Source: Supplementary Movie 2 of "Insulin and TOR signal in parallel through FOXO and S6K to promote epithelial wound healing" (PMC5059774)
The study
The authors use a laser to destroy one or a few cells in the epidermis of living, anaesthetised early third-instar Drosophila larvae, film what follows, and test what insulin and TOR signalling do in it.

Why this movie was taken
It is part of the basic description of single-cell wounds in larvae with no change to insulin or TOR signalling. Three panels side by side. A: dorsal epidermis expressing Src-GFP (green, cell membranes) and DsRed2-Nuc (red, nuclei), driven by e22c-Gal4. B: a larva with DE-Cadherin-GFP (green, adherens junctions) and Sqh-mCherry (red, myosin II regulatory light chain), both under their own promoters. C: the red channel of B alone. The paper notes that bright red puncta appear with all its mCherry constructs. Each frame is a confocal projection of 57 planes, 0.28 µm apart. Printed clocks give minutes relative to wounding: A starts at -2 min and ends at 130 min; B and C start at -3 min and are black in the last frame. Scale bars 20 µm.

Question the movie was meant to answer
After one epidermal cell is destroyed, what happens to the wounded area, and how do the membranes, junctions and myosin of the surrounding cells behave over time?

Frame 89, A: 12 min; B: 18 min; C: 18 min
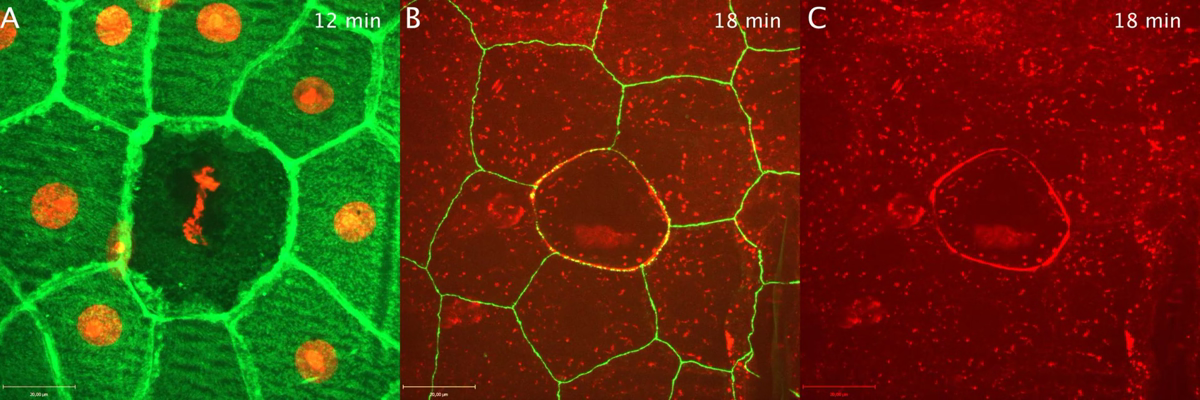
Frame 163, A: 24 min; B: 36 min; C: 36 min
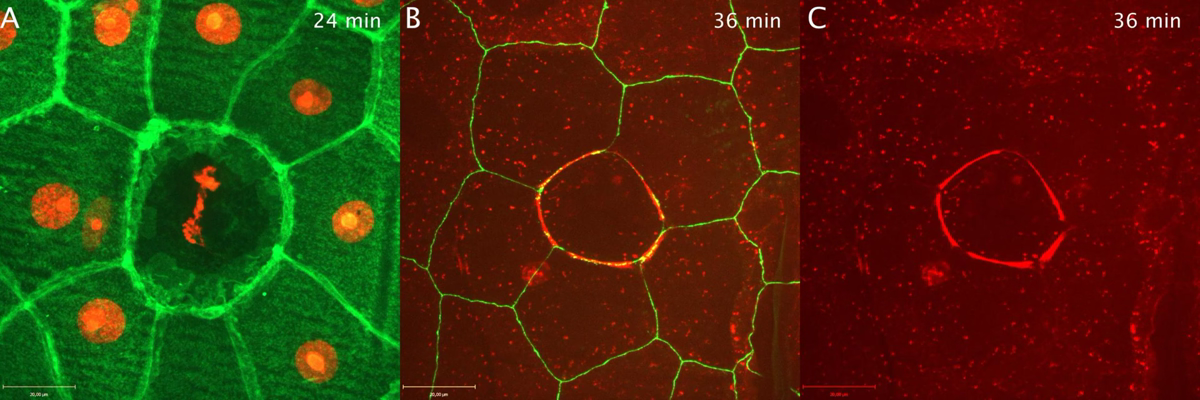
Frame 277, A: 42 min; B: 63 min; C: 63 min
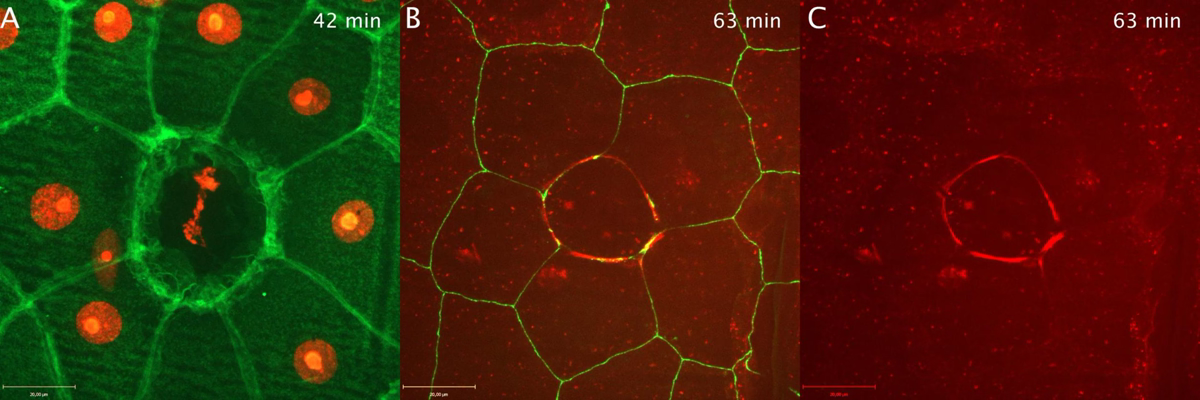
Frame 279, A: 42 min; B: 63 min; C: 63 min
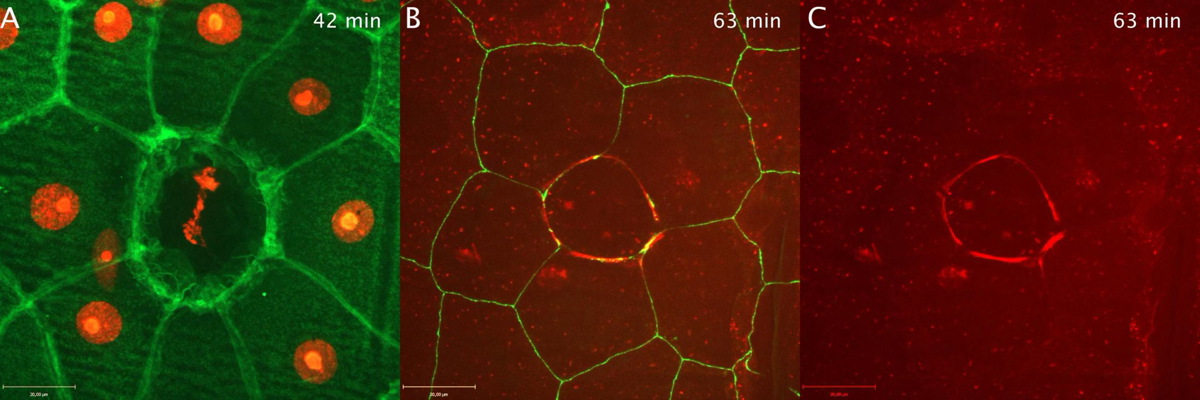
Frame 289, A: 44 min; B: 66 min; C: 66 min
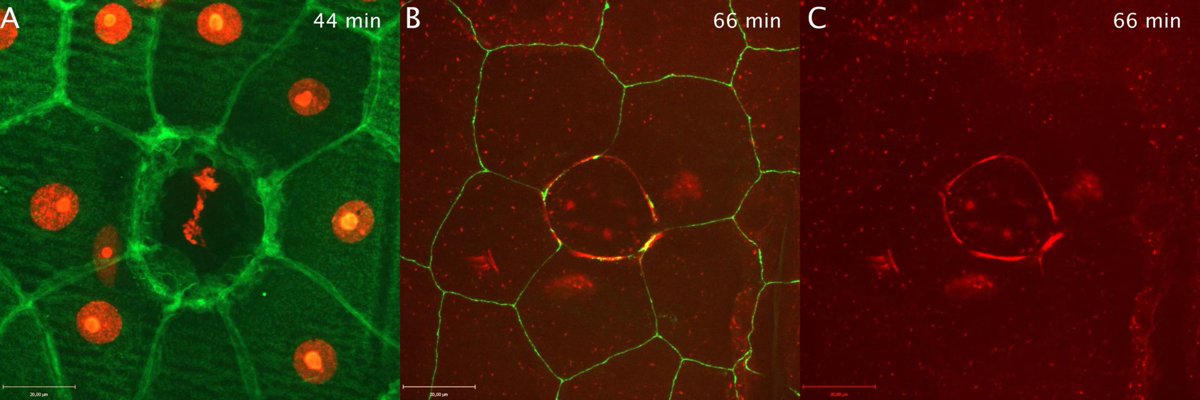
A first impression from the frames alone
The cadherin outline shrinks at a near-constant pace while edge myosin rises, frays and mostly disappears. Seen: Sqh-mCherry forms a ring by 12 min, is strongest around 30 to 50 min and is almost gone by 147 min, while the cadherin outline goes on shrinking at a similar rate from 18 to 120 min. Inference: closing speed is not set simply by the amount of visible myosin. Spreading sheets may carry the later phase, or weak residual myosin may suffice against falling resistance. Bleaching exaggerates the loss, but the fraying and segment-by-segment disappearance argue against bleaching alone.

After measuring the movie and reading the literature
Fading wound-edge myosin is mostly bleaching until late
In one filmed larva, the myosin ring around a one-cell wound seems to vanish while the wound outline keeps shrinking, but set against other fading spots of the same red tag, the ring's average signal does not fall until nearly two hours.

What could not be tested comes first: there is no bleaching control, no acute myosin or Rac block, and no membrane marker in panel B. Everything below about cause is inference, and the bleach-referenced result is from one larva.

When one epidermal cell of a fly larva is destroyed, its neighbours gather myosin along the wound edge. The first reader saw this ring rise, fray and almost vanish while the cadherin outline shrank steadily, and inferred that visible myosin does not set the speed.

The raw picture is largely right. Edge myosin peaks at 30-51 min and is near background by 147, while the outline falls from about 1,020 to about 400 µm² at 120 min. The pace is only roughly constant: radial speed varies about two-fold, 0.086 to 0.040 µm/min.

The main problem is fading of the tag. Red puncta away from the wound fade alongside the ring. Against 86 of 226 puncta that persist, the ring is 3.2 at 45 min, 3.4 at 105, 3.3 at 117, 2.2 at 129 and 1.4 at 141; two later-started persistent sets agree. Against all 226, the ratio rises to 105 min before falling, so some puncta vanish for other reasons. Distant GFP-cadherin fades more slowly, but GFP is a different dye. No puncta set shows a fall before about 105 min.

Two things exceed uniform bleaching. First, 4 of 12 sectors lose half their corrected signal by 87 min, while 2 never do. Myosin-rich sectors moved faster in 3 of 5 windows, not in 2. Second, after about 115 min the ring disappears faster than the puncta. The outline is then mostly gaps, so I tracked spots: the area between 4 of them still shrinks, by 3.3 µm²/min at 105-120 and 1.9 at 138-150, although the left-top pair does not approach. In that window the reader could be right, but such wounds usually seal by about 95-130 min, so the movement may follow closure.

Raw fading with shrinkage appears in 2 of 2 other movies, but neither could be bleach-corrected and tracing was poor; the multi-cell ring strengthens somewhat around 160 min.

Fig. 1e appears to be this larva, fragmentary ring included, yet the legend calls the cable maintained throughout. Area and circumference are plotted (Figs 1c, 9e); I found no intensity. Supplementary Figs 2 and 3 were read only as legends. The text already credits larval closure mainly to protrusion; myosin is required in larger larval wounds.

Verdict: the appearance is real, the central contrast is probably mostly bleaching, and the late effect is modest.

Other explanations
1. Early real disassembly with protrusion-driven closure (the reader's idea): about 20% for 45-110 min; about 35% for after 115 min, where real loss overlaps with continuing landmark movement. For: panel A and the text show basal lamellipodia. Against: puncta fade as fast as or faster than the ring; protrusion is unseen in this larva.
2. Loss of focus or a display change as main cause: about 10%. Background red fluctuates (median 74-113 between 9 and 63 min), but the ratio to puncta is smooth and distant cadherin fades gradually.
3. Late movement is rearrangement after the wound has sealed beneath: about 50% for 120-150 min. Source wounds close at about 95-130 min, measured between lamellipodia, not at the cadherin outline. Untested here.
4. Weak residual myosin against falling resistance: untested; needs force measurement.

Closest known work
Nearest opened: PMC5059774 (source): same movie and ring; it plots circumference and wound area. Left as new: only the bleach-referenced time course, in one larva.
PMC6352908 (larval wound review; passages opened): myosin heavy chain is required for larval closure; the cable is discontinuous at pinch wounds and continuous at laser wounds. No speed-versus-intensity course in the passages read.
PMC6826034 (passages opened): junction protein loss around larval wounds; no closure defect in larvae lacking epidermal E-cadherin or beta-catenin; larval cells appear to rely more on protrusive migration. Not myosin kinetics.
PMC7810754 (not opened; abstract): lamellipodia plus discontinuous cables in apoptotic extrusion; a similar mix, in extrusion rather than wounds.
PMC3053312 (not opened; abstract, a check lists no such paper; it is): crawling can close wounds without purse strings.
PMC4309897 (not opened; abstract): cable tension closes non-adherent gaps.
PMC3585516 and PMC4555830 could not be opened.

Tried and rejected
Fixed-region puncta percentiles as reference: two regions gave the same rise, plateau and fall, but one was disturbed at 87 min (probably a passing blood cell) and the adjTR region overlapped the wound edge, so single puncta were followed.
'Outline stops exactly when myosin is gone': rejected by landmark tracking.
'All landmarks converge late': rejected, the left-top pair does not.
s2 and s12A as quantitative replicates: rejected; early s2 and s12A traces cut across the ring and late traces follow almost no signal.
Drift: up to about 5 px, corrected in the sector and landmark analyses.

